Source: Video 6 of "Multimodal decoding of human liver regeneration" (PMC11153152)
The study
The authors profile human livers with acute liver failure and use a mouse model of acetaminophen (APAP) overdose, which kills hepatocytes around the central veins, to study how the liver repairs itself.

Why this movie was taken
It is part of the intravital imaging of injured liver in living, anaesthetised mice, filmed within the period 36-42 h after APAP (350 mg/kg). In Hep;tdTomato reporter mice, hepatocytes express cytoplasmic tdTomato (red) after hepatocyte-targeted Cre delivery (AAV8.TBG.Cre); other cells are not labelled. In their analysis, the authors derive the wound from the inverted hepatocyte channel, so the area lacking red signal is treated as wound. Multiphoton z-stacks (40-50 µm) of fields around a central vein were taken every 10 min for 6 h; the clock printed here runs from 0 to about 1 h 50 min in the last usable frame. Single panel; the dashed box marks a region magnified in a companion movie. Scale bar 30 µm.

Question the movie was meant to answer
What do the hepatocytes around the necrotic area do over time, and does the unlabelled area change?

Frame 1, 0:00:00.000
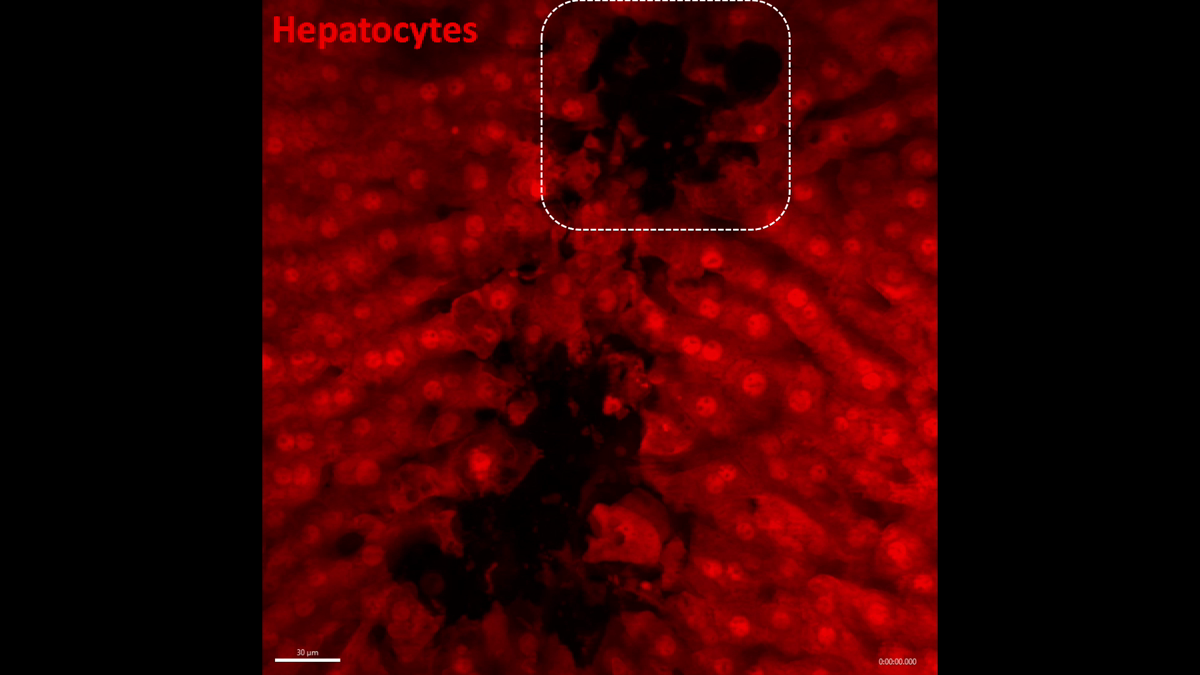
Hepatocytes in this mouse liver are arranged in plates, normally one cell thick (PMC2010106), separated by sinusoids that carry blood toward a central vein. The hepatocytes nearest that vein form most of the toxic acetaminophen metabolite NAPQI, mainly through the cytochrome P450 CYP2E1 (PMC5161305). Once glutathione runs out, NAPQI damages their mitochondria and they die by necrosis, while cells farther out survive. Repair then requires clearing the debris and refilling the space, by division, enlargement or movement of survivors; the movie tests whether border hepatocytes move in.

At this first time point, a day and a half after the overdose, the wound is open. Intact plates, with round nuclei and many binucleate cells, converge on two irregular areas without tdTomato, joined by a bridge of labelled hepatocytes. Those areas have lost hepatocyte cytoplasm but need not be empty: they probably hold debris, infiltrating immune cells and stromal cells, all unlabelled, and vein lumen may account for some of the loss. Small tdTomato fragments inside are probably remnants of dead hepatocytes. Border cells look disturbed, some vacuolated, some ragged or angular, and one large bright cell juts into the lower gap. A single frame cannot say whether such cells are dying or advancing.

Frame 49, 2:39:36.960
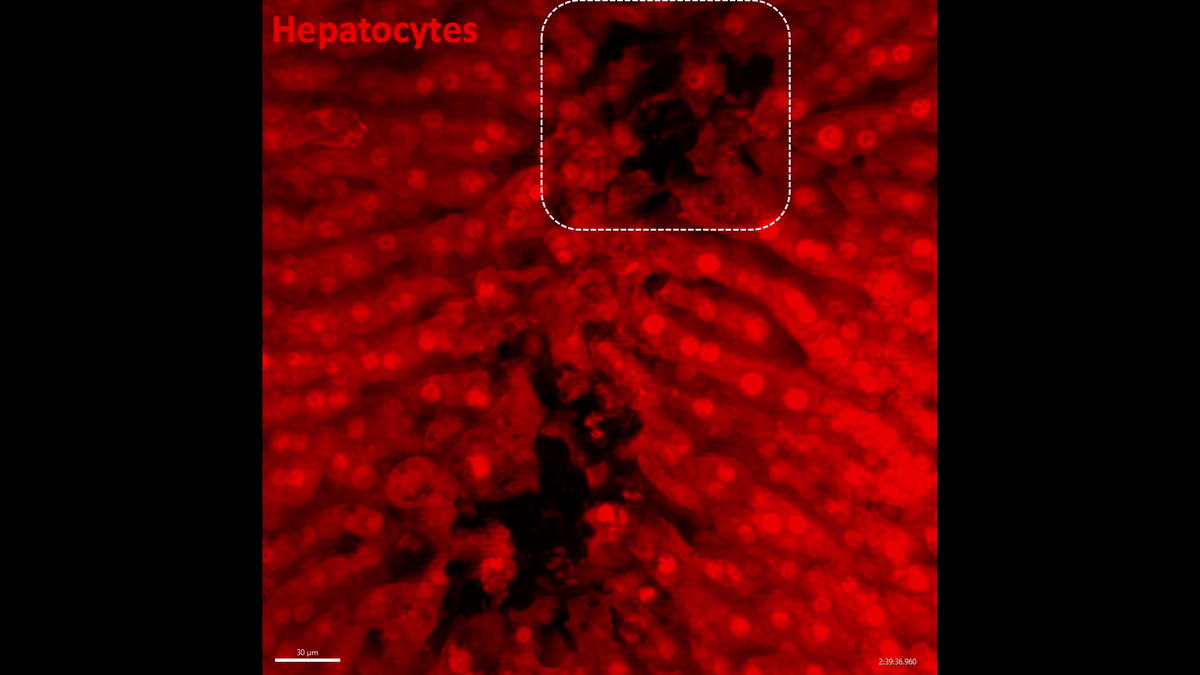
Border hepatocytes appear to extend into the wound: over these two hours and forty minutes the area without tdTomato falls by almost half in the lower gap and by nearly two fifths in the upper one, nearly all of it after about 1 h 20 min. On the left of the lower gap, a small labelled body already at the edge swells by about 1 h 40 min and by 2 h is joined to the neighbouring cell with the bright nucleus. That nucleus and those of plates farther out barely shift, and no division is evident, so spreading, with actin-driven protrusion at the free edge, is a plausible cause. Labelled cytoplasm also subdivides the upper gap.

How much of this is movement is uncertain. The two gaps shrink in the same ten-minute steps, and both widen slightly together at about 2 h 20 min, while nuclei in distant plates change as well. A shifting focal plane would do that, so it probably supplies part of the filling.

The jutting cell fades gradually behind a lobed, bright wound-facing end, so it is more likely damaged than advancing. Granular labelled material appearing opposite may be debris or a damaged cell. Far from the wound, one plate hepatocyte draws its cytoplasm into bright strands from about 1 h 20 min.

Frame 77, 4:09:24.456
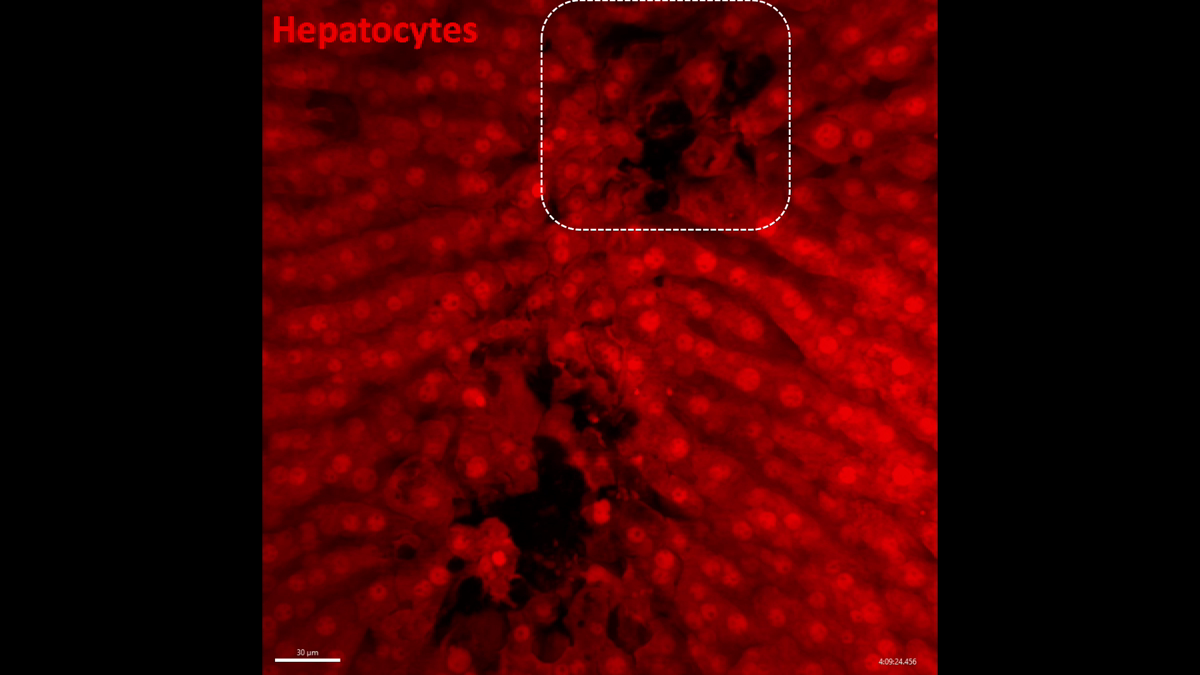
A hepatocyte in a plate far from the wound loses its label abruptly, probably dying late, while the gaps keep narrowing. Its cytoplasm had already drawn into bright strands around a ragged rim. Between about 3 h 40 min and 3 h 50 min the signal drops to less than half that of its neighbours, leaving a sharply outlined, cell-sized space, while nuclei beside it stay in place. Rupture with leakage of tdTomato fits that speed, although uptake by an unlabelled phagocyte is possible.

The unlabelled area falls by about a quarter in the lower gap and by more than a third in the upper one. The left-hand sheet holds its front, while the thin cytoplasmic bridge from its tip to the opposite border thickens, and by 4 h 10 min it contains nuclei. It is therefore not simply one process reinforcing itself: cell bodies have moved in or a deeper layer has come into view. Both gaps step together, at about 3 h 20 min for example, which favours some focal shift.

The granular body on the lower left margin now looks like a hepatocyte, with a distinct nucleus, continuous cytoplasm and short ragged projections. A bright fragment in the small upper pocket breaks into granules by about 3 h 30 min, perhaps engulfed by phagocytes. The whole field dims by about a sixth near 2 h 45 min, so cells that seem to vanish then may only have faded.

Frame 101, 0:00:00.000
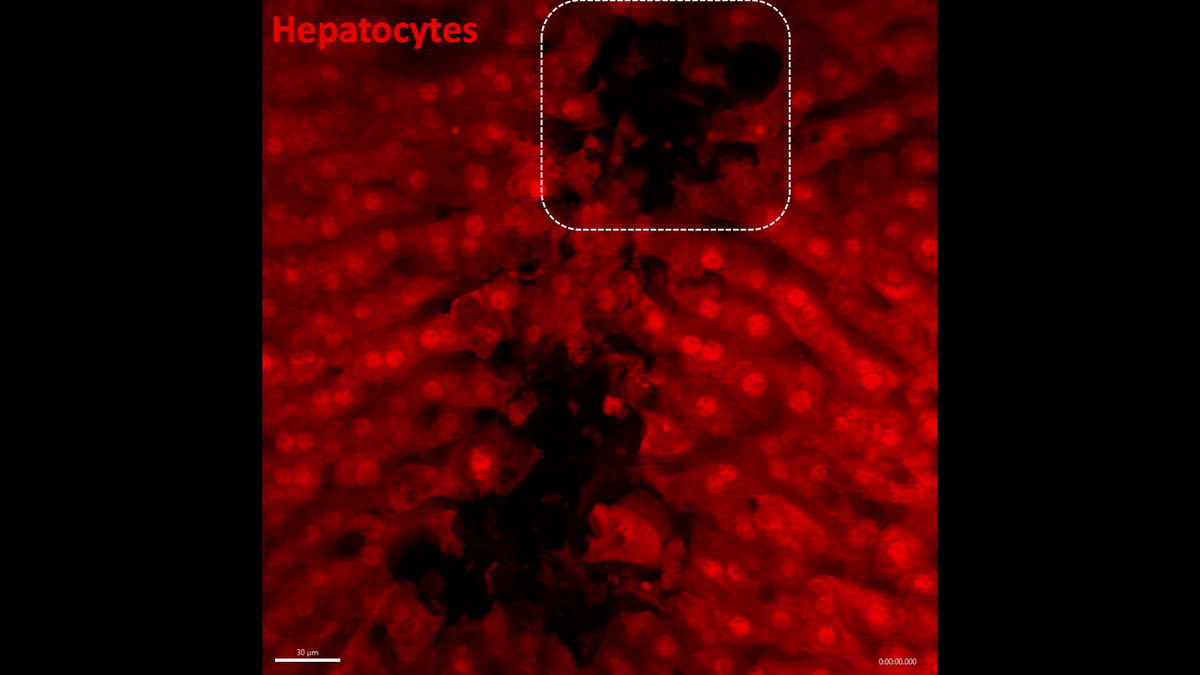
The wound has not reopened: the clock is back at zero, so the movie has restarted and the tissue is again as it was before closure. The real biology of this interval ends at about 5 h 19 min, when closure is nearly at a standstill. Each unlabelled area shrinks by only about a tenth to a sixth after 4 h 10 min; the left-hand sheet and its bridge hold, and the core of the lower gap stays open.

Breakdown of damaged material continues. A compact bright body on the right margin, perhaps a remnant of the large jutting cell, elongates by 4 h 39 min and breaks into a granular cluster by 4 h 49 min, shifting about 5 µm as it does so. Granules also go on collecting on the gap's floor. Neutrophils and macrophages are known to take up necrotic debris in APAP-injured liver (PMC11696981) and may be at work here, unlabelled, but fragmentation of a dying cell alone could explain it. The ragged hepatocyte keeps its nucleus and cytoplasm, so it probably survives. The hepatocyte lost from the distant plate does not recover: a paler space keeps its outline.

Beside the starting state, both unlabelled areas have shrunk by about two thirds without any visible division, which fits spreading or migration, although focal drift makes the exact amount uncertain.

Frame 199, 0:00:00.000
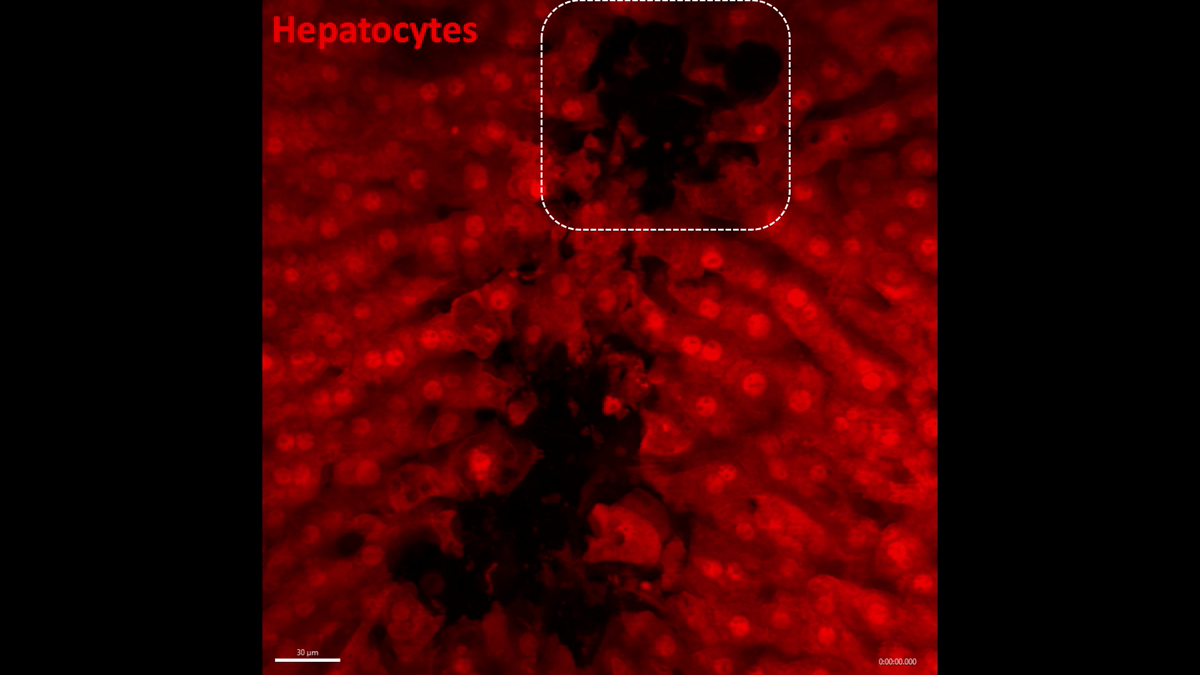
The wound has not reopened. The recording has looped again, so this pass is not an independent repeat of repair, but it does show the order of events more clearly. Border hepatocytes hardly advance in the first 50 minutes, when the unlabelled areas if anything widen. The left-hand one bulges by about 1 h 40 min and joins its neighbour in a broad sheet by about 2 h, after which its front holds. A lag followed by a burst could mean that a cell must first polarise or loosen its contacts, or that debris must first be cleared from its path.

That burst is not confined to one cell, however. The upper gap, 20 to 90 µm away, loses area in the same ten-minute steps as the lower one, and both briefly widen together at about 2 h 20 min, 3 h 40 min and 5 h. Separate groups of cells are unlikely to stay so closely in time, so shifts of the focal plane probably set much of the tempo.

The large jutting cell fades gradually from about 50 min onward, ending as a small bright remnant. It is therefore declining while survivors spread, though nothing here shows that one triggers the other.

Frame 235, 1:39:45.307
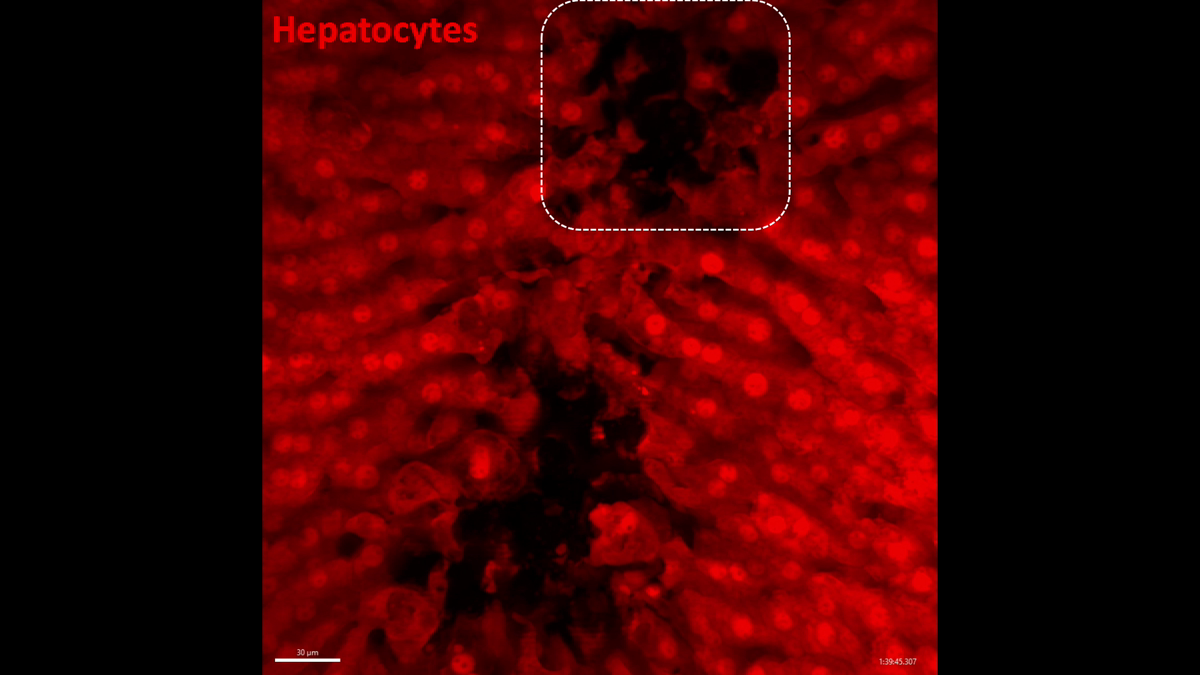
Border hepatocytes change little at first and then begin to fill the wound; this is a third replay, so it refines the picture without adding a repeat. Both unlabelled areas look larger at 20 min than at the start, as labelled edges dim together, and are smaller by only about an eighth to a sixth at 1 h 40 min. The dimming affects several edges at once and then reverses, as a small change of depth would produce, so it need not mean retraction.

The clearest local change is the left-hand bulge in the lower gap. A small labelled body sits there from the start, dims by 20 min, recovers, and enlarges steadily from about 1 h, so a hepatocyte may be spreading or extending from just outside the focal plane. The labelled bridge between the gaps firms its frayed lower edge into a blunt tongue by about 1 h 30 min, but that edge moves no more than about 3 µm. The nuclei behind it hardly move, so the edge is consolidating rather than pushing in.

Opposite the bulge, a compact bright remnant loosens over the first 40 min and is breaking up by 50 min, leaving granules around a small dark space. The large jutting cell becomes dimmer at its rear and mottled. Debris breakdown and spreading therefore overlap, perhaps with unlabelled phagocytes clearing space.

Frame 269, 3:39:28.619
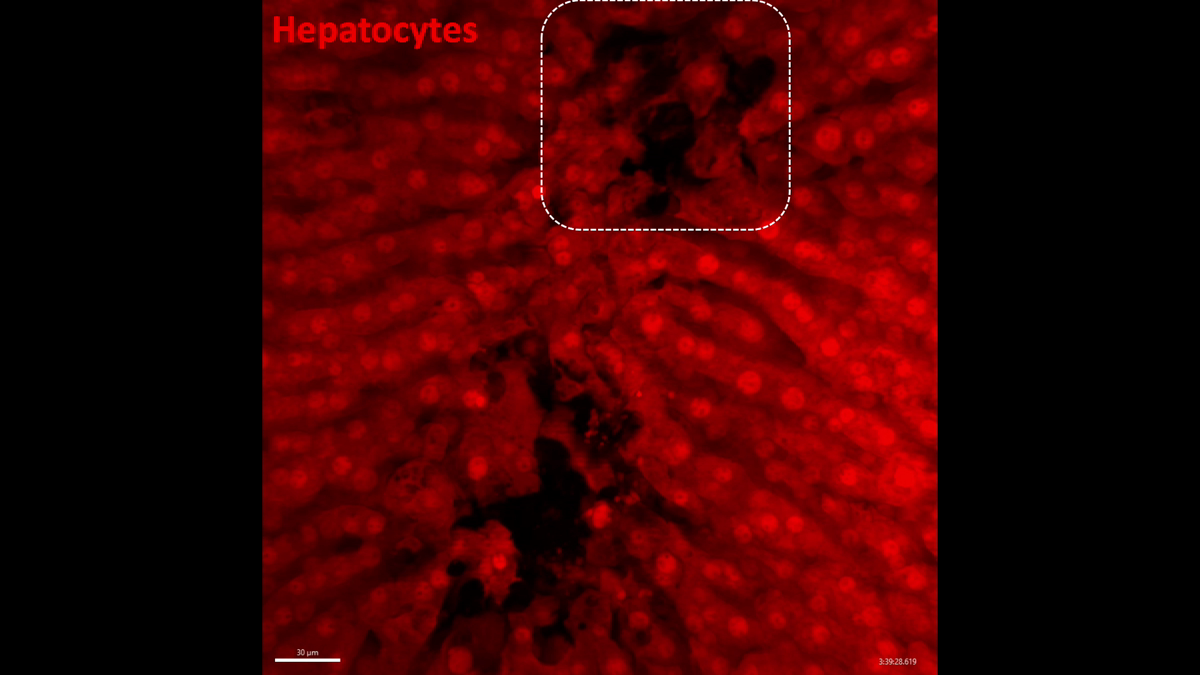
Border hepatocytes gain most ground around 2 h, then fill more slowly; this is still the third replay, so only the order of events is new. Both unlabelled areas fall by more than two fifths between 1 h 40 min and 3 h 40 min, roughly half of that by 2 h 10 min and the rest in later steps shared by the two gaps. On the left of the lower gap, the bulge and the rounded, vacuolated cell with the bright nucleus form one sheet by about 2 h, and its edge barely moves afterwards. The rounded outline stays visible inside the sheet and fades only over the next hour, while the nucleus stays put. That fits either flattening or a gradual change of depth.

The ragged hepatocyte appears below the sheet over the same steps, even dimming slightly together with the sheet and the strand near 2 h 20 min. Its signal therefore partly reports focus, although its spiky edge is real structure.

The large jutting cell does not collapse suddenly. Its rear dims progressively through 2 h 30 min, leaving bright lobes at the wound-facing end, and its apparent disappearance by 2 h 50 min coincides with dimming of the whole field. It was declining before and during the sheet's formation.

In the upper gap, a nucleated labelled island broadens and joins the border, although focal drift may contribute.

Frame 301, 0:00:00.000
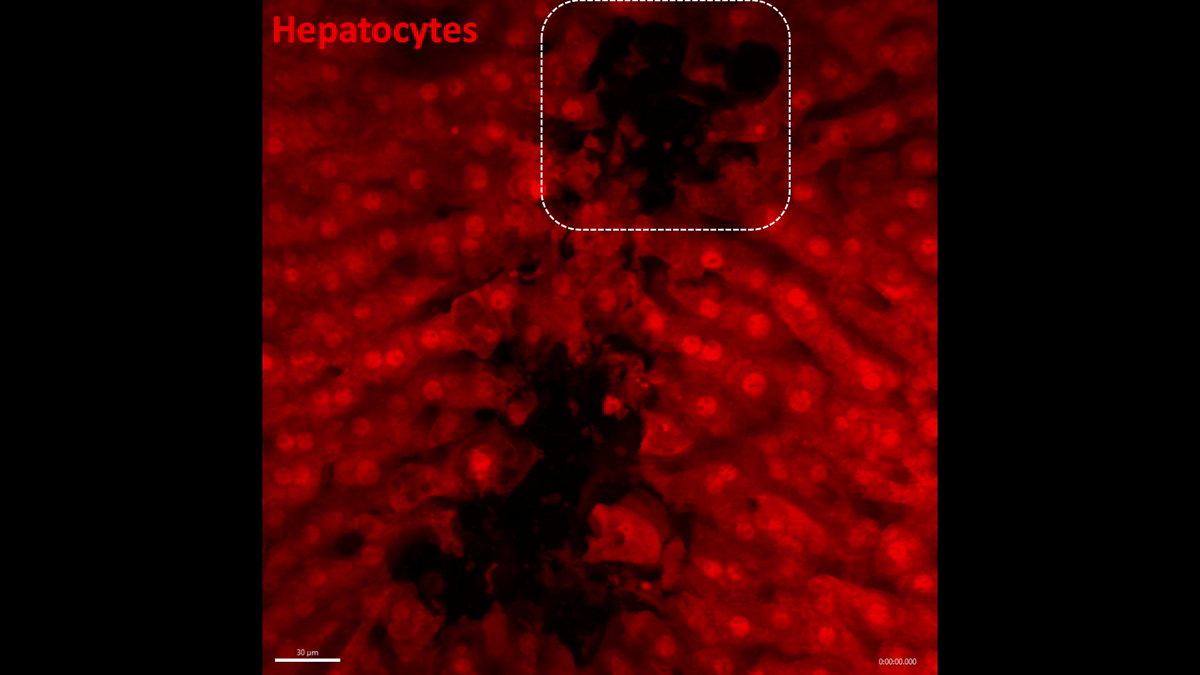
Border hepatocytes add the last of the visible filling between 3 h 40 min and about 4 h 30 min and then stall; the clock later returns to zero, so the reopened gap is only another replay. The unlabelled area falls by a further quarter or so in the lower gap and nearly a third in the upper one. The left-hand sheet nevertheless keeps its edge and the core of the lower gap stays open. Spreading may have reached a limit set by cell tension, remaining debris or an obstacle we cannot see.

Part of the late filling is probably a deeper layer. Fine dark boundaries between cells become distinct within the sheet from about 4 h, with further nuclei by 4 h 20 min, so the sheet contains several hepatocytes, and nuclei appear in the strand beside it.

Breakdown continues while the front stalls, as the right-hand remnant fragments between 4 h 29 min and 4 h 49 min and granules collect on the gap's floor. The ragged hepatocyte keeps its nucleus in place. Rounded lobes form its upper edge while spikes remain below, so different parts of its edge behave differently and its fate is unclear.

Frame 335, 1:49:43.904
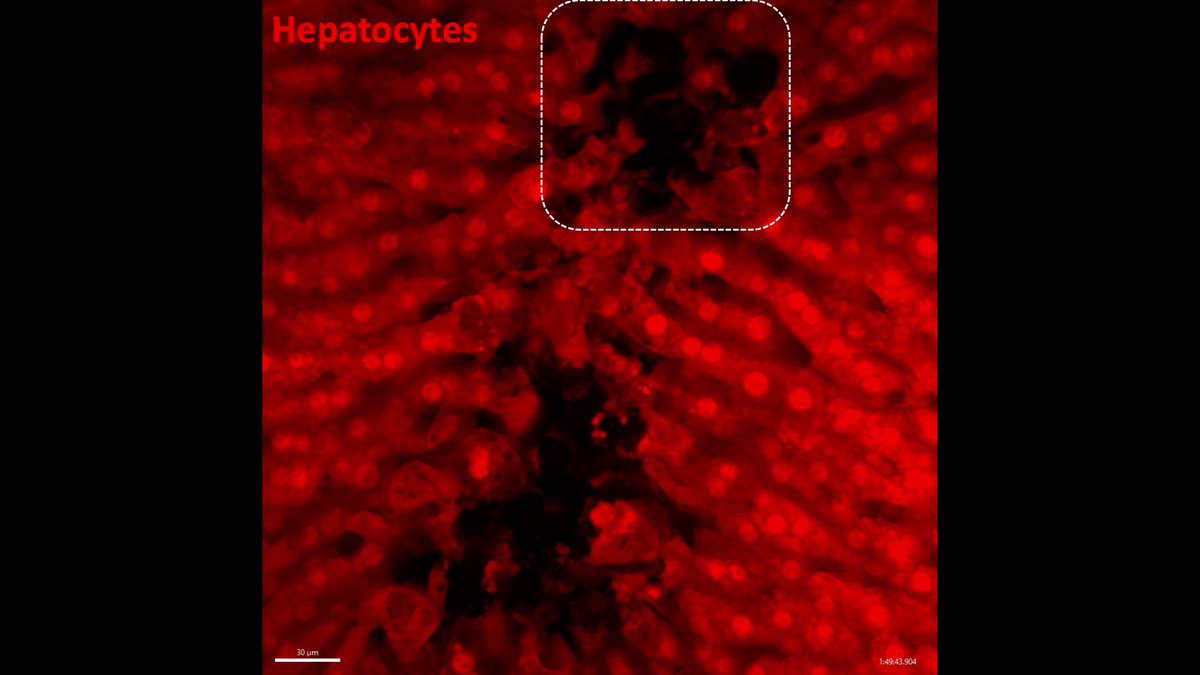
Border hepatocytes begin to narrow the upper gap only slightly by 1 h 50 min; this is a fourth replay, so it refines the timing without adding a repeat. Its unlabelled area first widens by about a seventh at 20 min and ends about a seventh below the starting value. The lower neck shows why care is needed: it widens by about a third over 50 min, then narrows again as lobed or pointed edges of hepatocytes appear on both sides, yet at 1 h 50 min it is no tighter than at the start. Reversible widening across both gaps fits a small change of depth better than retraction and re-advance. A labelled, nucleated island becomes distinct higher up, which could be a cell extending or a cell coming into focus.

The bridge between the gaps consolidates: clefts at its top narrow and its lower edge firms up, while most nearby nuclei hold their positions. That fits local spreading and perhaps re-forming contacts, though ringed nuclei turning uniformly bright show that focal drift contributes.

The large jutting cell keeps its overall outline, while its wound-facing end becomes brighter and lobed from about 1 h 10 min and its rear dims. Blebbing of a dying cell is possible, but another level of the cell would look similar. No division is visible.

